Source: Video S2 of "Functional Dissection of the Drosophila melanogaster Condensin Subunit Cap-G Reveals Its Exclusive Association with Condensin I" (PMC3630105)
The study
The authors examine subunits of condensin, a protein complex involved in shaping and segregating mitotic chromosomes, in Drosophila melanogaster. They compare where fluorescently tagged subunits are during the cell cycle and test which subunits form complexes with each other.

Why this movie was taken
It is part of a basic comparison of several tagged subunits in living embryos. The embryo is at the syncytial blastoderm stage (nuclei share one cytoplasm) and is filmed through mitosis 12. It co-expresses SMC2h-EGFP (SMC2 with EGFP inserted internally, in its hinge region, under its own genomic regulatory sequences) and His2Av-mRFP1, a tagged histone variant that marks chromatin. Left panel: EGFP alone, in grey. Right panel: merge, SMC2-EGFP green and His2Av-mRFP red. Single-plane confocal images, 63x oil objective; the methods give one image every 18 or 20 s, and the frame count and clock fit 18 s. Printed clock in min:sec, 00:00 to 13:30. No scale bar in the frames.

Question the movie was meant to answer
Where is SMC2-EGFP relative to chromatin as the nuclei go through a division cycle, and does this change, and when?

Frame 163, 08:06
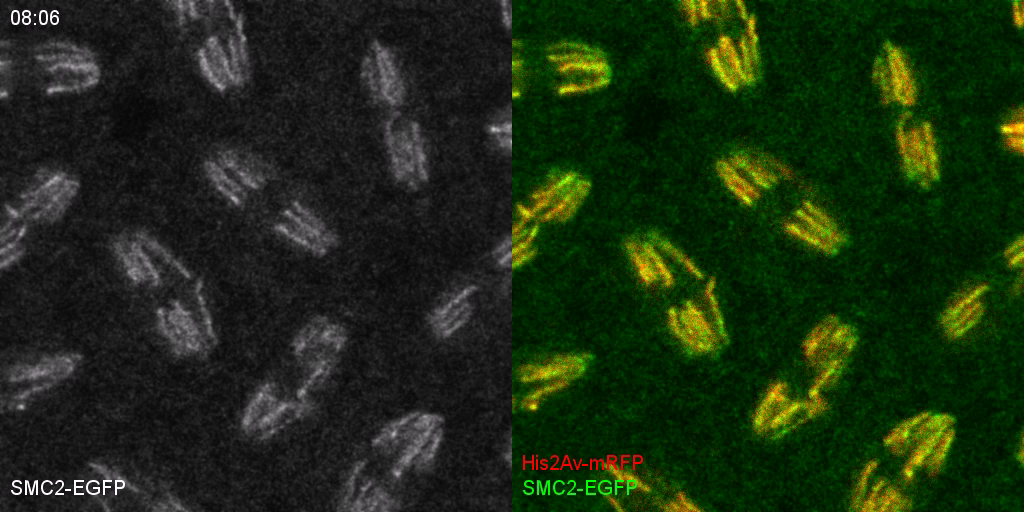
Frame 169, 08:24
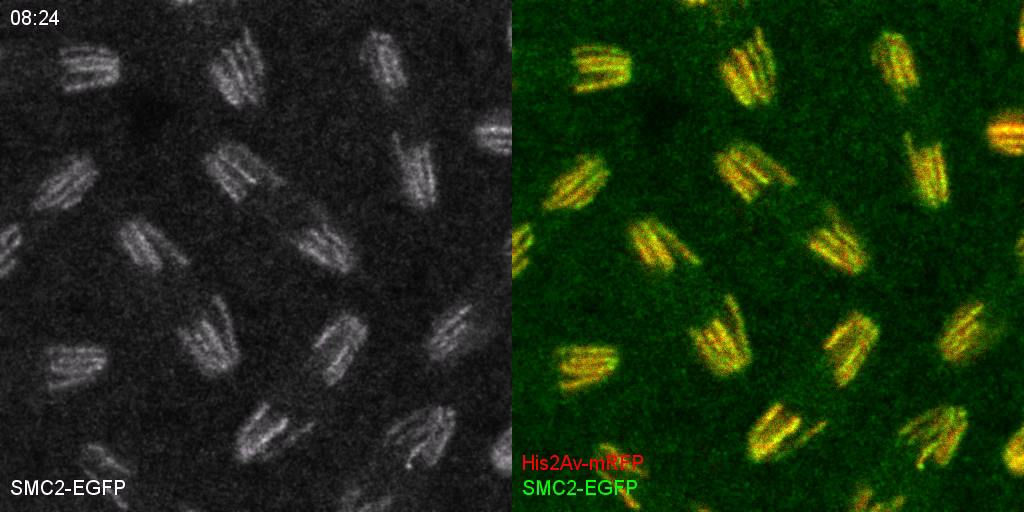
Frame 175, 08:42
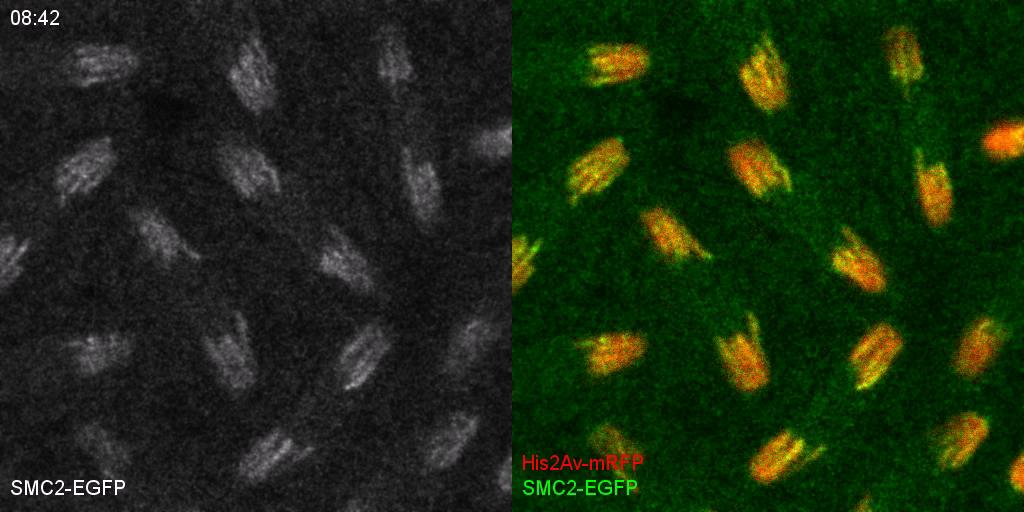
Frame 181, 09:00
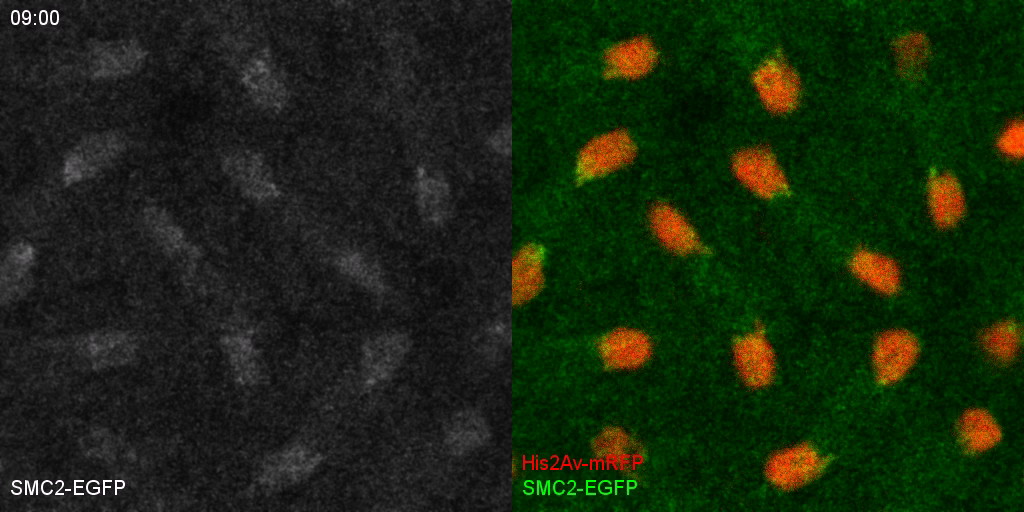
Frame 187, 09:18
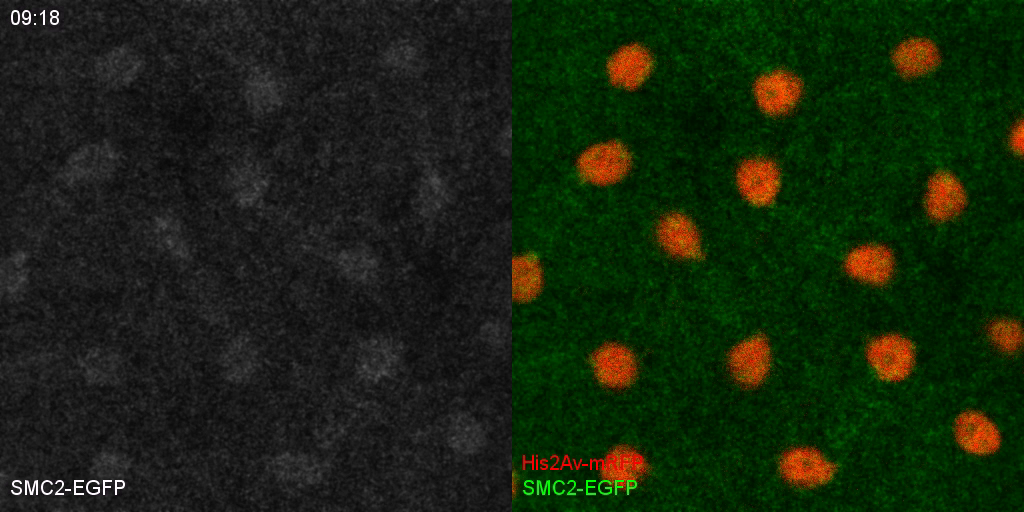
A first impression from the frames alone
Condensin leaves the leading, centromeric chromatin before the trailing arms. Seen: at 08:42 the poleward part of each set is already poor in SMC2-EGFP relative to His2Av-mRFP, while the trailing arms still carry SMC2; at 09:00 only the midzone-facing tips keep a clear excess. Notes 11 and 12 record about half as much SMC2 per His2Av at the poleward side. Established: a midzone Aurora B phosphorylation gradient and local Cdk1 decay have been described in anaphase. Inference: condensin unloading may be positional, set by distance from the midzone, so that arms still being resolved keep condensin longest. Condensin tied to unresolved or stretched DNA, independent of kinase position, would give the same order.

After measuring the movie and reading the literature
Condensin leaves chromosomes from pole to middle
In the fly embryo movies examined, as chromosomes finish separating, the shaping complex condensin falls first at the leading end nearest the spindle pole and last in the trailing arms, within about 20-40 seconds.

What was not tested comes first: no kinase was seen or perturbed, centromeres are unmarked, and distance from the midzone cannot be separated from distance from the centromere. So the cause is open; the order of loss is seen.

Condensin shapes mitotic chromosomes and leaves them as division ends. The paper says only that all subunits leave in late anaphase or early telophase, and plots one value per nucleus. The movie holds more.

In 12 chromatid sets I measured SMC2-EGFP relative to His2Av from the poleward end to the midzone-facing tips. At 08:24 the profile is nearly flat. Eighteen seconds later the tips carry a median 1.87 times as much SMC2 per histone as the pole end, in 12 of 12; at 09:00, 2.05 times, 12 of 12. By 09:36 the difference has gone with the signal. Green alone agrees: the pole end keeps 53% from 08:24 to 08:42 while the tips keep all. The next interval's loss is nearly even, so the ordered step is brief.

Artefacts tested do not explain it. Correcting for clipped red or brighter midzone haze reduces the effect without removing it. Sisters facing opposite ways agree, and earlier frames with large movement lack it.

It repeats. At the start of loss Cap-G shows it in 12 of 12 sets by inner bins and 11 of 12 by outer bins, after an opposite, pole-high profile. Cap-D2 shows it in 12 of 12, nine of them solid; one Cap-G NM cell shows it in both daughters. At later, low-signal steps the pattern fades or reverses in a few sets.

The likeliest reading is release by spindle position as kinase activity falls. In Drosophila cells a midzone Aurora B and Cyclin B1-Cdk1 gradient is proposed to keep condensin I phosphorylated until chromosomes move away (PMC6706241). At equal distance from the midplane, short-arm tips are no better retained than long-arm shafts (tip higher in 3 of 13), which speaks against a property of tips. But at one distance the ratio keeps falling, so a static ruler is not enough, and a weaker distance slope exists before loss.

The figures of this experiment stop before, or skip, the release interval, or average over nuclei. The closest papers, two by Afonso in 2014, could not be read and may contain the pattern. I score it as a new case of a known kind. The decisive test is fast volume imaging with a centromere marker, with Aurora B or Cdk1 inhibited just after anaphase onset.

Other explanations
1. Order set by distance from the centromere, whatever the spindle position: about 20%. For: Cap-G also loads first at centromeres (Figs 3B, S7); not separable from midzone distance here. Against: nothing decisive. 
2. Retention on unresolved or stretched DNA, or at arm tips: about 8%. For: the last signal is on long trailing arms. Against: sets are visibly apart, and at equal distance tips do not exceed shafts (3 of 13 comparisons). Unseen threads are not excluded, and tip edges are blurred. 
3. Chromatid coalescence or envelope re-formation from the pole side: about 8%. For: poleward chromatids merge into a smooth red mass as signal falls. Against: green there halves while red hardly changes, so it is loss and not only compaction. The envelope was not imaged. 
4. Artefact (channel delay, red threshold, haze, focus): about 4%. Against: absent at 08:06-08:24 despite large movement; seen in green alone; survives red offsets and side-specific background; sisters mirror each other; four movies. The exact size of the outermost bin may still be biased.

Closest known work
Nearest opened: PMC6706241 (passages; Afonso 2019, Drosophila S2 and human cells). As chromosomes move away from the midzone, Cdk1/Aurora B substrates, 'e.g. Lamin B and Condensin I', are dephosphorylated. Same: a positional rule that names condensin I. Differs: the passages read concern incompletely separated chromosomes. Left as new: graded loss along each normal chromatid in embryos, with its timing.

NOT readable: PMC5240038 (Afonso 2014, Science) and PMC4614036 (Afonso 2014, Cell Cycle), both tried and not in the open collection. A check describes the first as a midzone Aurora B gradient delaying decondensation of incompletely separated chromosomes; from memory (a lead) it works by retaining condensin I. It may show this pattern; this is the main gap.

PMC10040841 (passages): review of anaphase Aurora gradients; no condensin passage found.
PMC6028534 (passages): human condensin I falls after segregation, ~215,000 to ~125,000 CAP-D2, whole chromosomes; no pole-to-tip order in passages read.
PMC5451211 (passages): condensin I inactivation in fly embryos; no release order in passages read.
PMC2938479 (abstract opening only): yeast, centromere-to-telomere separation and condensin-dependent recoiling; not release.
PMC5703609 (abstract opening only): condensin release needs Ran-GTP in fission yeast.

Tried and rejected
Red clipping, uneven green background, saturation and image direction were tested and do not explain it. Channel delay is judged only from the absence of the pattern in earlier moving frames. A static distance threshold fails. Arm-tip identity is not supported (3 of 13).

Measurements against or weak: Cap-D2 one step after onset is no longer tip-high in the outer bins (median 0.65, 1 of 3 sets); Cap-G two steps after is reversed in bin4/bin2 (0.58, 1 of 4), both at low signal; one Cap-G set of 12 fails tip/pole at onset. SMC2 loss in the second interval is nearly even. The distance slope exists before loss (7/8). Automatic tracking followed only 5 of 12 Cap-D2 sets. In the repeat one value, 18.3, has a near-zero denominator, and two sets near the bright lower edge are weak. Cap-G NM is one cell, already graded when first measured. One call-44 pair was skipped.

